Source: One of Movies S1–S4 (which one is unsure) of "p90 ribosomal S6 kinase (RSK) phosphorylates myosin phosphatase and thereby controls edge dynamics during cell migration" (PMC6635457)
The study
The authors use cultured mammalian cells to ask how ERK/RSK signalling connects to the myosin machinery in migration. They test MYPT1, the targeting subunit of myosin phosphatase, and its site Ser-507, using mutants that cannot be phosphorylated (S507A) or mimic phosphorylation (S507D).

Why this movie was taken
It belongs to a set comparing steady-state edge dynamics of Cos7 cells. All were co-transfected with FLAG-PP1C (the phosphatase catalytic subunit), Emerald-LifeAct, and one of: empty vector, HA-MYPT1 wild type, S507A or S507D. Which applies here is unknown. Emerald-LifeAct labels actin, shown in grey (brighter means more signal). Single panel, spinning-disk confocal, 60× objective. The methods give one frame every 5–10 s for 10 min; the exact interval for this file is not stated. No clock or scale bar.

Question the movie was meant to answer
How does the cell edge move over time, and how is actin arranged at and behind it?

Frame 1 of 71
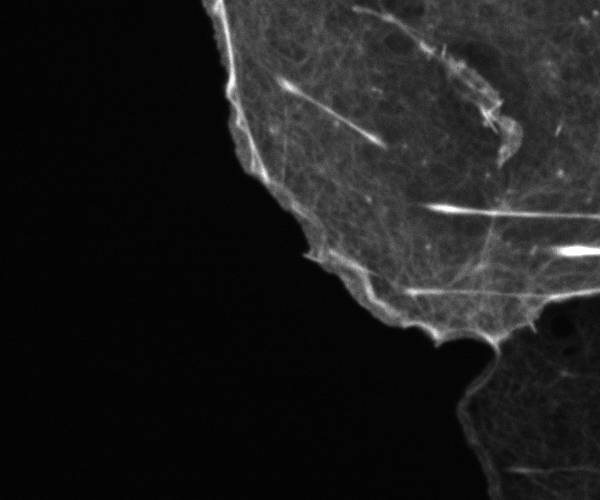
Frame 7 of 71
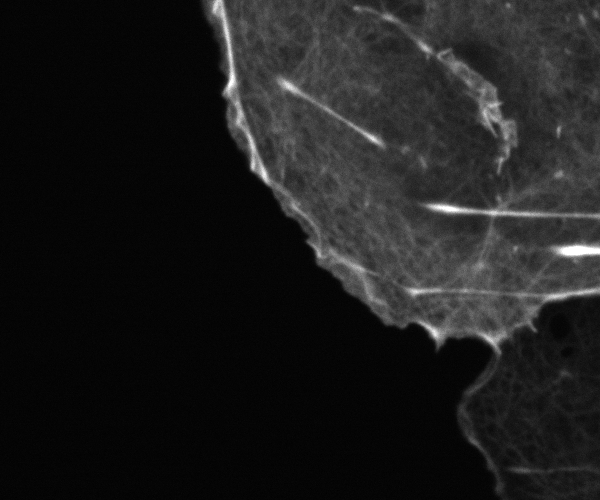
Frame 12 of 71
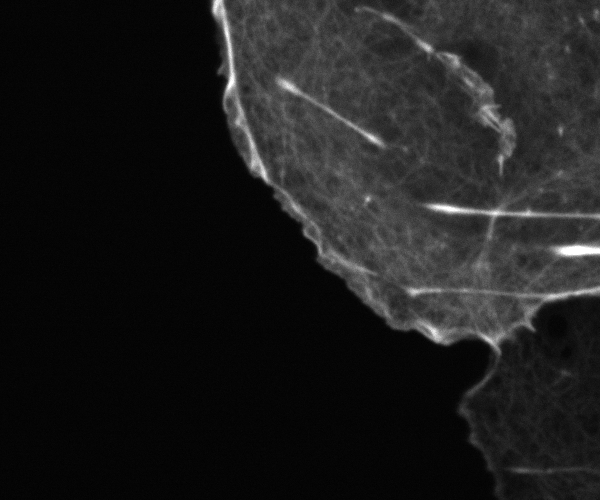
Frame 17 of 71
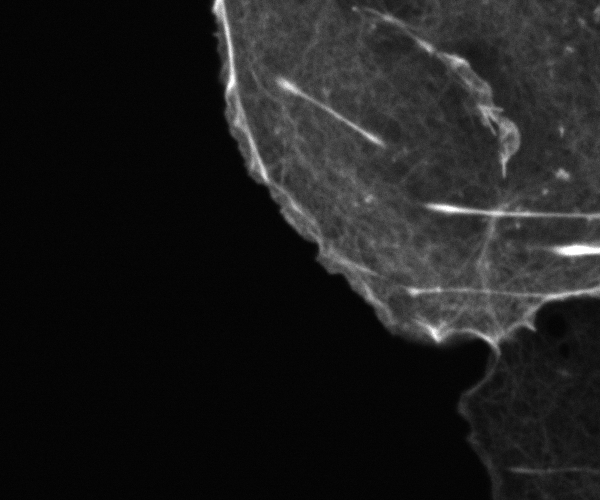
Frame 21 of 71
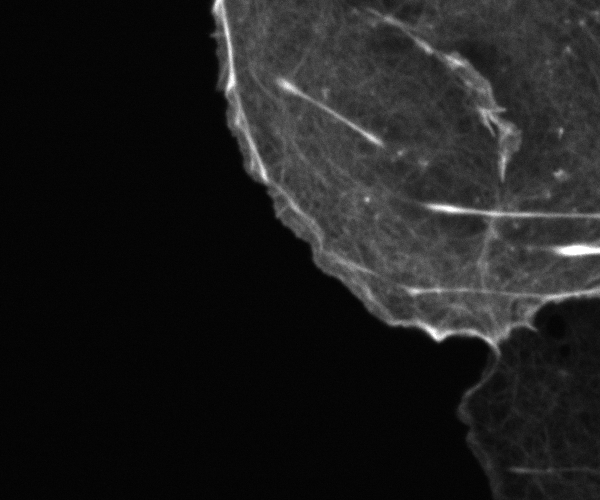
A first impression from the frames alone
One fixed cortical site assembles actin again and again, and later bursts are larger. Seen: LifeAct lights up at practically the same place in frames 1-3, 12-22, 39-47 and 65-71, with faint hints near 9, 33 and 53-57. The first two bursts are compact spots. The third spreads into a patch by 45, and the fourth breaks into a many-spotted cluster by 69-71. In frames 57-67 faint cortical lines meet at the site, and one seems to run back to the fibre tip. Known: endocytic actin is usually small and brief, while podosome-like or aster-like actin can be larger and can recur. Inference: a persistent seed, such as a clathrin plaque, an old adhesion remnant or a cortical bundle node, keeps renucleating actin and may recruit more each time. The background does not predict this.

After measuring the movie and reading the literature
Actin keeps flaring at the same cortical spots
At one fixed spot in a nearly still part of a cell, actin lit up and faded at least four times; repeated events at the same places were commoner than chance in 2 of 4 cells examined, but growth from one flare to the next was not a rule.

What cannot be tested comes first. The movie has one actin channel, so nothing here shows what sits at the site, and no check of return to background was run at repeat sites other than this one.

The recurrence at the reader's site is real. At a fixed point in the flat cortex, beyond the tip of a thick stress fibre, LifeAct lights up, fades to background and lights up again. Strong episodes run through frames 1-4, 10-23, 39-48 and 65-71, with a weak one near 55-58. In between, the above-background area drops to 0-3 pixels, and at frame 27 nothing is visible. Most bursts return to within about 3 pixels, while the frame drifts by less than one. Saturation and global flicker do not explain it. A mild focus change is not fully excluded, because a sharpness proxy is lowest while the site is dark, although fibre sharpness does not follow it.

It is not one special site. With fibres and edge excluded, 53 of 82 compact events in this cell sit at places that fire more than once, against 17 after local jitter; in other4 it is 82 of 175 against 38. Two further cells do not show it clearly, so the count is 2 of 4 cells. Flickering spots that never switch off would also be counted. The reader's site is uncommon but not unmatched: 3 of 231 random windows reach its peak change.

"Later bursts are larger" describes this site roughly, not a rule. Peaks run 27, 90, 142, 24, 172 pixels, with the file ending during the last burst. One of ten repeat sites in this cell and one of 24 in other4 are monotone; median last-to-first ratios are 1.02 and 0.97.

The simplest inferred biology is a long-lived platform that triggers short rounds of actin assembly, plausibly a persistent clathrin-coated structure. The nearest paper I opened, PMC3062526, reports clathrin structures that host several scission events. Cortical actin nodes, ventral actin spots and organelle-associated actin remain open, and the wide late patches fit some of these better than a single pit.

Figure 8A, row S507A, is this same movie rotated by 180 degrees; its last panel contains the spot, unmarked, and suggests about 5 s per frame. The text passages discuss only edge dynamics. The finding is unreported there, but it is a new example of a familiar kind. No effect of MYPT1 can be claimed from one cell per condition.

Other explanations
1. Excitable actin clusters or ventral actin spots/waves without a clathrin seed: about 27%. For: spreading patch at 45 and 69-71; ventral spots and waves in PMC3206032. Against: waves travel, and this returns to one place.

2. Actin assembly on an organelle near the membrane: about 13%. For: actin cycling on mitochondria, also in COS-7, lasting about 3-5 min per subpopulation; the late multi-spot patch could be such a cloud. Against: that cycling moves on to another subpopulation.

3. Passive crossing or bunching of cortical filaments: about 5%. For: faint lines at 57-66, and some repeat sites elsewhere were filament crossings. Against: the bursts at 1-3 and 12-22 show no such lines.

4. Imaging artefact or chance overlap of unrelated events: about 5%. Against: drift at most 0.6 px, no saturation, steady frame means, jitter null rejected. For: the focus proxy varies (0.070-0.084), is lowest around frames 25-37 when the site is dark, and higher during bursts. The bursts may contribute, since the proxy window contains the site, but a slow focus change could modulate visibility. Fibre sharpness does not follow it (6.56-7.14).

5. Old adhesion remnant linked to the fibre tip: not testable without an adhesion marker. The site lies about 50 px beyond the tip, and a connecting line is seen only late.

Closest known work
Nearest: PMC3062526 (passages read). Clathrin structures can persist after scission and host several scission events; LifeAct is in its recruitment survey. Same: repeated recruitment at a persisting spot. Differs: TIRF in fibroblasts, clathrin shown directly. Left as new here: only the example, in Cos7 S507A and one companion cell, with longer bursts and a late spread into a cluster; no new mechanism.

PMC5511353 (opened with search words, none matched; abstract): plaques as actin-controlled hubs, N-WASP and Arp2/3 dependent. I verified no repeat-burst series there.

PMC5708734 (passages read): sub-micron Arp2/3-dependent cortical actin nodes with N-WASP and cortactin. Differs: nodes move along the meshwork; no fixed-site recurrence in the passages read.

PMC3206032 (passages read): ventral F-actin spots and waves. Differs: defined as moving features.

PMC5056443 (passages read): actin cycles over mitochondria, including COS-7. Differs: moves between subpopulations over 14 min.

PMC2731173 (abstract only): coated pits versus plaques.

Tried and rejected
- First detector run returned nothing (likely memory or time) and was rewritten.
- First mask excluded the site as a stable structure because its median contrast is high, a sign that some signal is often present there; relaxed in checks.
- Uniform random placement was too weak a null because spots crowd in some areas; replaced by local jitter.
- Some repeat sites in a check lie on fibres, near the edge, or at crossing filaments. A check widened the exclusions and dropped elongated events; a few, for example (530,248), remain near fibres.
- Growth as a rule: rejected. Event size over time falls in all four movies (rho -0.17, -0.32, -0.50, -0.29).
- The site's own upward trend (rho 0.47) lies inside the random-window 5-95% range (-0.70 to 0.71).
- Figure scale bar not used; its calibration was not checked.
- Not run: a return-to-background test at every repeat site, and a focus-corrected size series. No calls remained.

